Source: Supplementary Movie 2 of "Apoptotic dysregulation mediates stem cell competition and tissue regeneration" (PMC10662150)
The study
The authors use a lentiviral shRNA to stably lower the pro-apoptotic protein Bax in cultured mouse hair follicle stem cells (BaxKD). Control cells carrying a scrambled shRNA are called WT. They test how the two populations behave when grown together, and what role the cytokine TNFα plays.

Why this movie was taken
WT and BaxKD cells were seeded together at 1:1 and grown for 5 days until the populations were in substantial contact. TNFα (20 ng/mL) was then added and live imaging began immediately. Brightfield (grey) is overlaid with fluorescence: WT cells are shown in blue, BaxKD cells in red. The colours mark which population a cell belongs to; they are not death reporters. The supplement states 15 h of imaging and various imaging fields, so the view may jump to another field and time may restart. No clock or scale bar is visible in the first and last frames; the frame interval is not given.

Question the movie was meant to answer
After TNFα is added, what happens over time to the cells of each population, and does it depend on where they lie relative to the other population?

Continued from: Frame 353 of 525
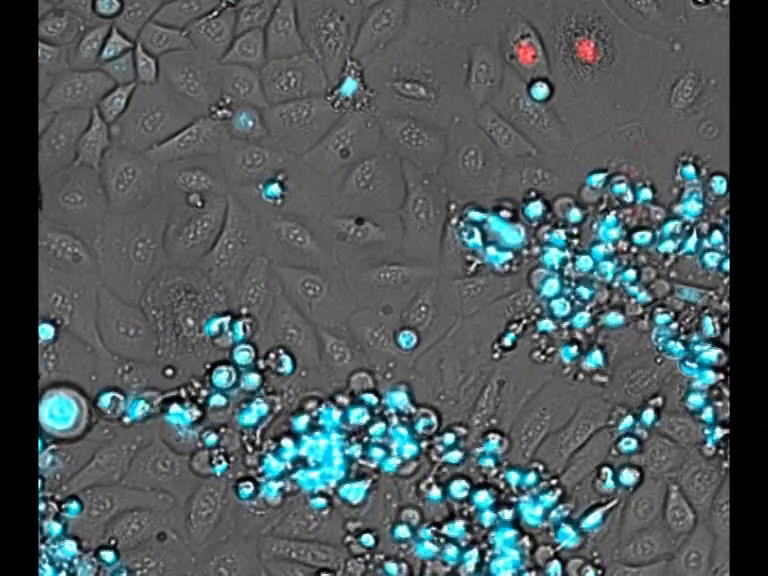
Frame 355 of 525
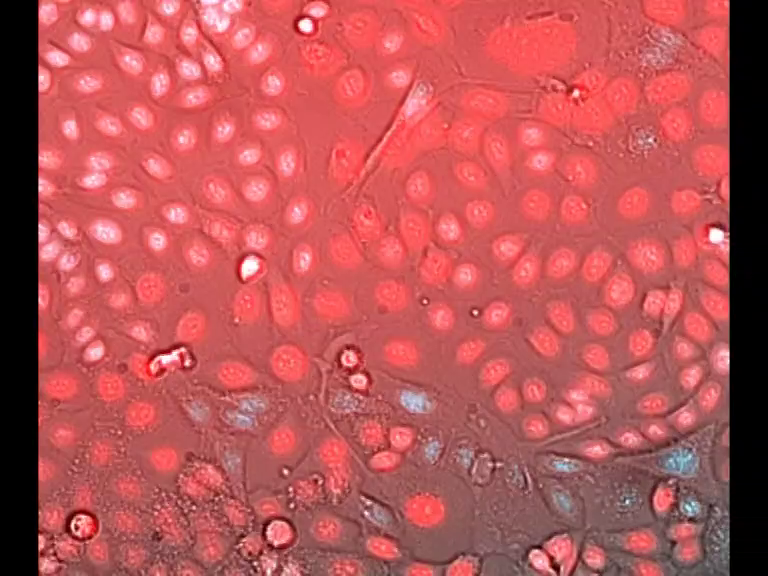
The movie has moved to a fifth field, probably near the start of another TNFα exposure, where the arrangement is reversed: BaxKD cells form most of the sheet and the recognisable WT cells lie in a thin, broken band among them. Nearly every WT cell is therefore close to a BaxKD cell, with no protected WT interior, yet most are still flat or spindle-shaped. If contact sensitises WT cells, this band should die early and almost together.

BaxKD cells are mostly intact, packed with small nuclei at the upper left and broader elsewhere. One has a giant nucleus, possibly polyploid. Several rounded or lobed refractile bodies carry BaxKD label; some may be dividing, others already dying, so they form the baseline here. Pale nuclei at the upper left could reflect strong label or mixed channels, and haze may hide weak WT label.

In the previous field, corpses only shifted slightly before the cut.

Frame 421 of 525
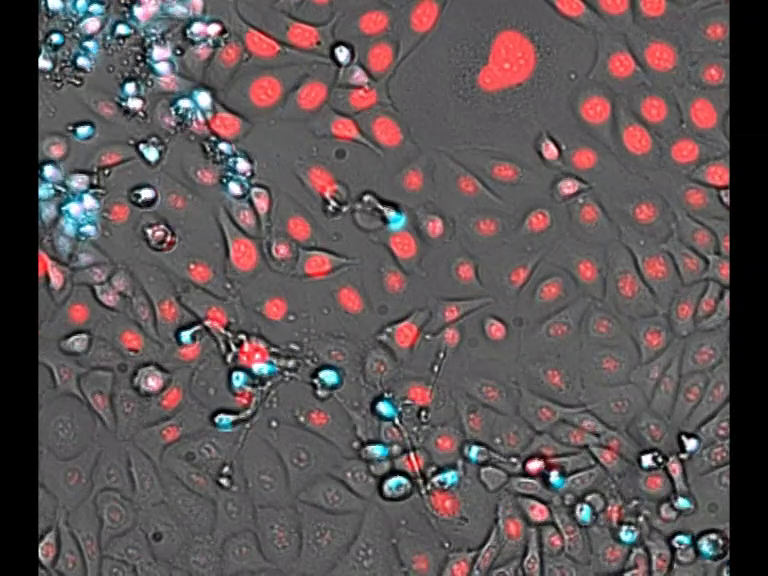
WT death picks off the thin band cell by cell, not all at once as I predicted. WT cells near the right margin, at the upper-right corner and at the lower right go first, a cell left of the band's middle collapses at nearly the same time, and the rest follow out of order. A large flat cell between two early corpses and the stretched left end hold out longest, then fail together. Nearly all these cells lie close to BaxKD cells, so contact may sensitise them, but each still keeps its own time and no wave runs along the band. The spindle cell near the upper centre collapses early, leaving retraction fibres and shredded membrane, then swells into a balloon, suggesting secondary necrosis.

The packed upper-left cells I called BaxKD show WT signal while still flat as haze clears, so many are probably WT or mixed. They die later: first at the upper edge and the BaxKD-facing side, then abruptly at the left margin. At least one of them has clear BaxKD label while it blebs and turns near-white and then WT-like as a corpse, so corpse signal cannot identify genotype.

Most clearly labelled BaxKD cells, including the giant-nucleus cell, stay attached, and some spread or elongate near freed space. One compact BaxKD-labelled body among lower-right corpses may be dead. Elsewhere label fades from flat, intact cells.

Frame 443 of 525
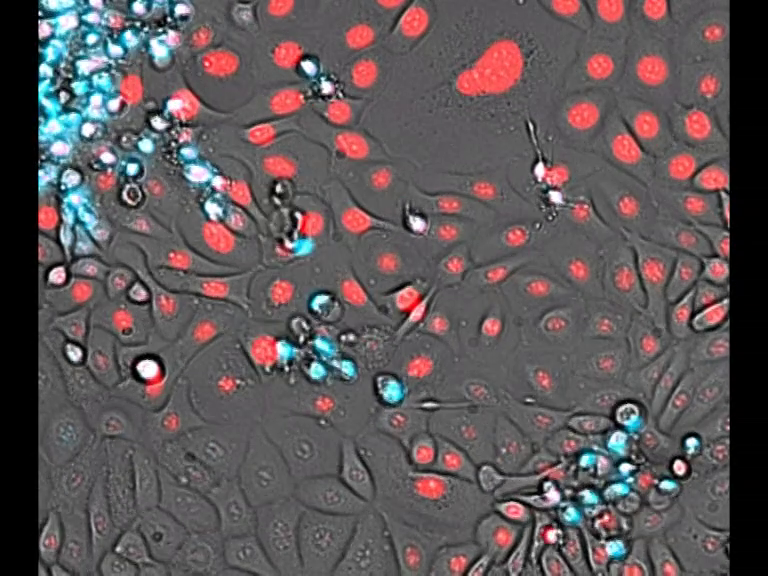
Classical WT killing gives way to corpse transport here, but scattered cells inside the BaxKD sheet now die. Below the giant-nucleus cell, two attached cells with pale BaxKD label round up and bleb one after the other, then condense into near-white bodies, the upper one keeping a long thin process. A third cell near the sheet's centre does the same early in the interval, after being attached with BaxKD label. If these are BaxKD cells, residual Bax or Bak may still trigger death. Their paleness leaves mixed identity possible, and the near-white shift again makes WT-channel signal in corpses unreliable. The bright sphere at the left was a rounded body earlier in this field, so it is not a new death.

WT corpses from the middle of the band drift and gather at the lower right, so that cluster is not fresh local killing. The upper-left dead patch becomes denser, probably through contraction plus drifting bodies, while nearby BaxKD cells shift toward it. One teardrop-shaped cell beside its corpses flattens and re-spreads. Most BaxKD cells, including the giant-nucleus cell, remain attached.

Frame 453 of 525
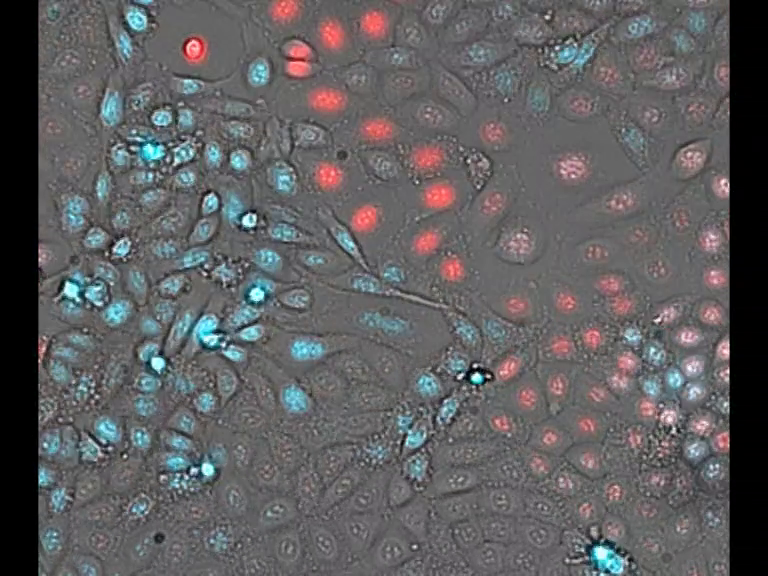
The movie has moved to a sixth field, probably with time restarted. WT death is only beginning here, while most of both populations stays attached and some cells still divide. A broad WT patch on the left meets BaxKD cells on its right, and bright WT corpses already scattered through the patch form the baseline.

At the contact zone, a WT cell beside BaxKD cells contracts into a compact refractile body with blebs. Other WT cells bleb or condense at the upper left and deeper inside the patch, so border position is not required for early death. Two adjacent WT cells move apart, one becoming a spindle, so the living WT cells remain motile.

A BaxKD cell at the upper border rounds up, cleaves and leaves two matched halves, strong evidence that BaxKD cells can complete division under TNFα. In the packed group at the right, cells with either label or pale, mixed signal mostly remain intact despite close contact, so contact again does not fix timing.

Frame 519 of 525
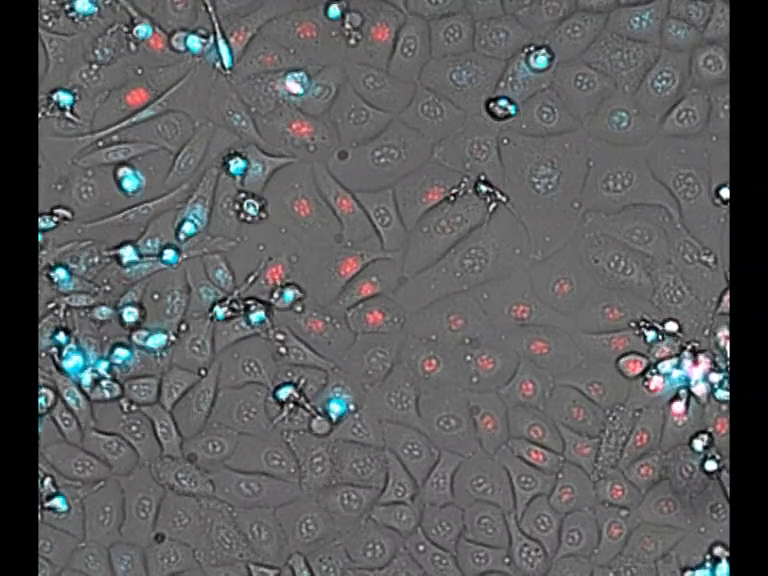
WT death runs through this field from several starting points at once. The narrow WT tongue at the BaxKD contact zone collapses into a tight blebbing clump, but WT clusters in the upper left, the left interior and the lower left begin to condense over the same few frames. The tongue empties most completely, while individual WT cells farther left hold out much longer. Further clusters then fail and join into a chain. This field therefore gives only weak support for border bias: contact may make collapse more complete, but it does not clearly make it start earlier.

The mixed group at the right fails later, cell by cell, into a bright mass containing BaxKD-labelled and near-white bodies. Some of its cells bleb while still showing pale BaxKD label, so BaxKD or mixed cells have probably died there, through residual Bax or Bak, or been dragged loose by contracting neighbours.

The central corpse clump breaks up and leaves within a short part of the interval, probably by detaching, and flat cells occupy its place. Strongly labelled BaxKD cells shift toward the WT side, consistent with migration into vacated substrate. Some weakly WT-labelled spindles remain alive at the left. One large flat cell changes from BaxKD-like to faint WT-channel signal, so weak labels cannot settle genotype.

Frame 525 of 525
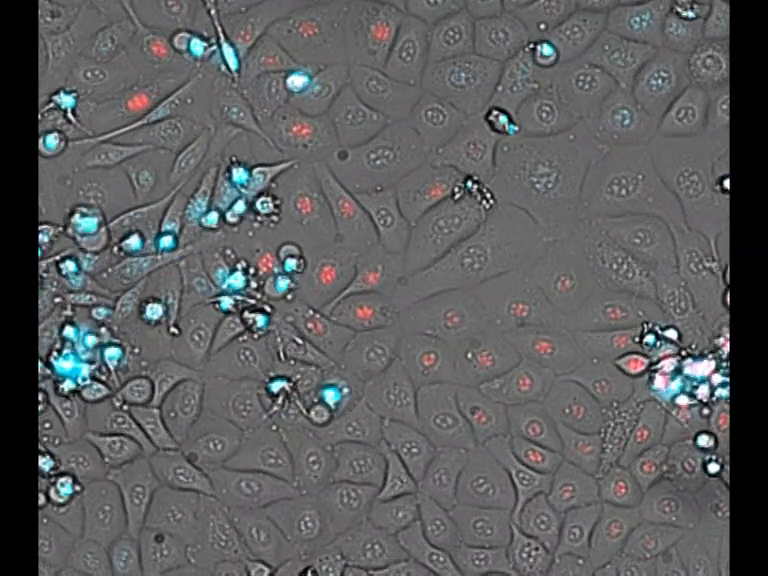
Killing has nearly run its course in this final interval, and I find no clear new WT death among the largely intact sheet. Beside the border debris, a bright ballooned WT body with blebs abruptly comes to lie against two adjacent, weakly labelled WT cells. Both flat nuclei can still be made out beside or beneath its glow, so it probably drifted in and lodged there, although early condensation of one of the pair cannot be excluded. Most other rearrangement is drift too: ballooned corpses come and go, and some lodge among the left-hand spindles, so the denser clusters there are not proof of new killing.

Several strongly labelled BaxKD cells edge toward the WT side, consistent with gradual migration into freed substrate. At the right-hand clump, one BaxKD cell narrows into a spindle while its dead neighbours become more uniformly near-white, so resistance is still incomplete.

Across the fields, TNFα exposure is accompanied by loss of most recognisable WT cells, in several fields first near BaxKD borders. Without matched WT-only edges, these views cannot separate contact sensitisation from edge effects.

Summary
Mouse hair follicle stem cells of two genotypes share a sheet exposed to TNFα. TNFα receptors are known to send both survival (NF-κB) and death (caspase-8) signals (PMC5459754), and Bax and Bak can turn the latter into mitochondrial permeabilisation (PMC12644007). Lowering Bax should therefore raise the death threshold. Six fields play in turn, starting at frames 1, 88, 177, 266, 355 and 444. Each lasts 82–89 frames; if that is the stated 15 h, a frame is roughly 10 min.

Each field begins with mostly attached cells and some corpses. Recognisable WT cells then round, bleb and condense, mostly within the first two-thirds of each field: by frame 49 in the first, soon after 111 in the main patch of the second, between 289 and about 330 in the right-hand patch of the fourth, 364–410 along the band of the fifth and 456–495 in the sixth. Corpses later loosen, balloon and drift. Most BaxKD cells stay flat, some shift into freed substrate, and some divide (95–105, 448–453, and probably 182–194). Protection is incomplete: BaxKD-labelled cells die at 230–265, 421–443 and probably 470–500.

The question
Partly answered. Recognisable WT cells die far more than BaxKD cells, and a few WT-labelled flat cells remain at the end of several fields. Death often begins near BaxKD cells (1–49, 88–97, 177–185, 266–289), but position is not decisive: some WT cells touching BaxKD cells persist (187, 287), isolated interior cells die early (291–295), the WT band died out of order (364–410), and the sixth field began at several places at once (456–464). Fading label leaves many survivors unassigned, and dying cells gain WT-channel signal.

The untreated companion movie (14 fields, about 90 frames each) is the nearest control. WT clusters there also round and clump beside other cells in several fields, so some WT loss needs no added TNFα; but flat WT cells are still plain at the end of about eight fields, judged by eye, including a large patch whose edge faces BaxKD cells and open space. This fits TNFα making WT loss more complete, and suggests that an edge or a BaxKD neighbour alone does not quickly kill. Fields were chosen, not matched, so neither TNFα nor BaxKD contact is proved to cause the border bias.

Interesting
First, WT death moves through clusters that contract together (1–49, 106–111, 297–330), yet single cells also die among intact neighbours (291–295). Dying cells may pull on or signal to neighbours, on top of individual thresholds. Moderately sure of the clustering, unsure of the cause. Live caspase-3/7 and caspase-8 reporters, with myosin inhibition, E-cadherin blockade or medium flow, would separate traction, contact and diffusible signals.

Second, some BaxKD-labelled cells die inside their sheet and turn near-white (230–265, 421–443), so bright corpses cannot be assigned by label. Residual Bax, Bak or a route independent of both could kill them; tBID can permeabilise mitochondria without Bax and Bak (PMC8762556). Sure that they died, less sure of genotype. Rounding alone misleads: one island cell that rounded and split re-flattened (182–194). Stable nuclear barcodes, single-cell Bax measurement and Bax/Bak double knockout would test this.

Third, WT corpses balloon and persist without visible engulfment (49, 87, 353, 421). Uncleared apoptotic cells are known to swell in secondary necrosis (PMC5216131); primary lytic death is possible. Sure of the ballooning, unsure of the mechanism. Time-resolved annexin V and propidium iodide, caspase, RIPK3/MLKL or gasdermin inhibition, and added macrophages would distinguish these.

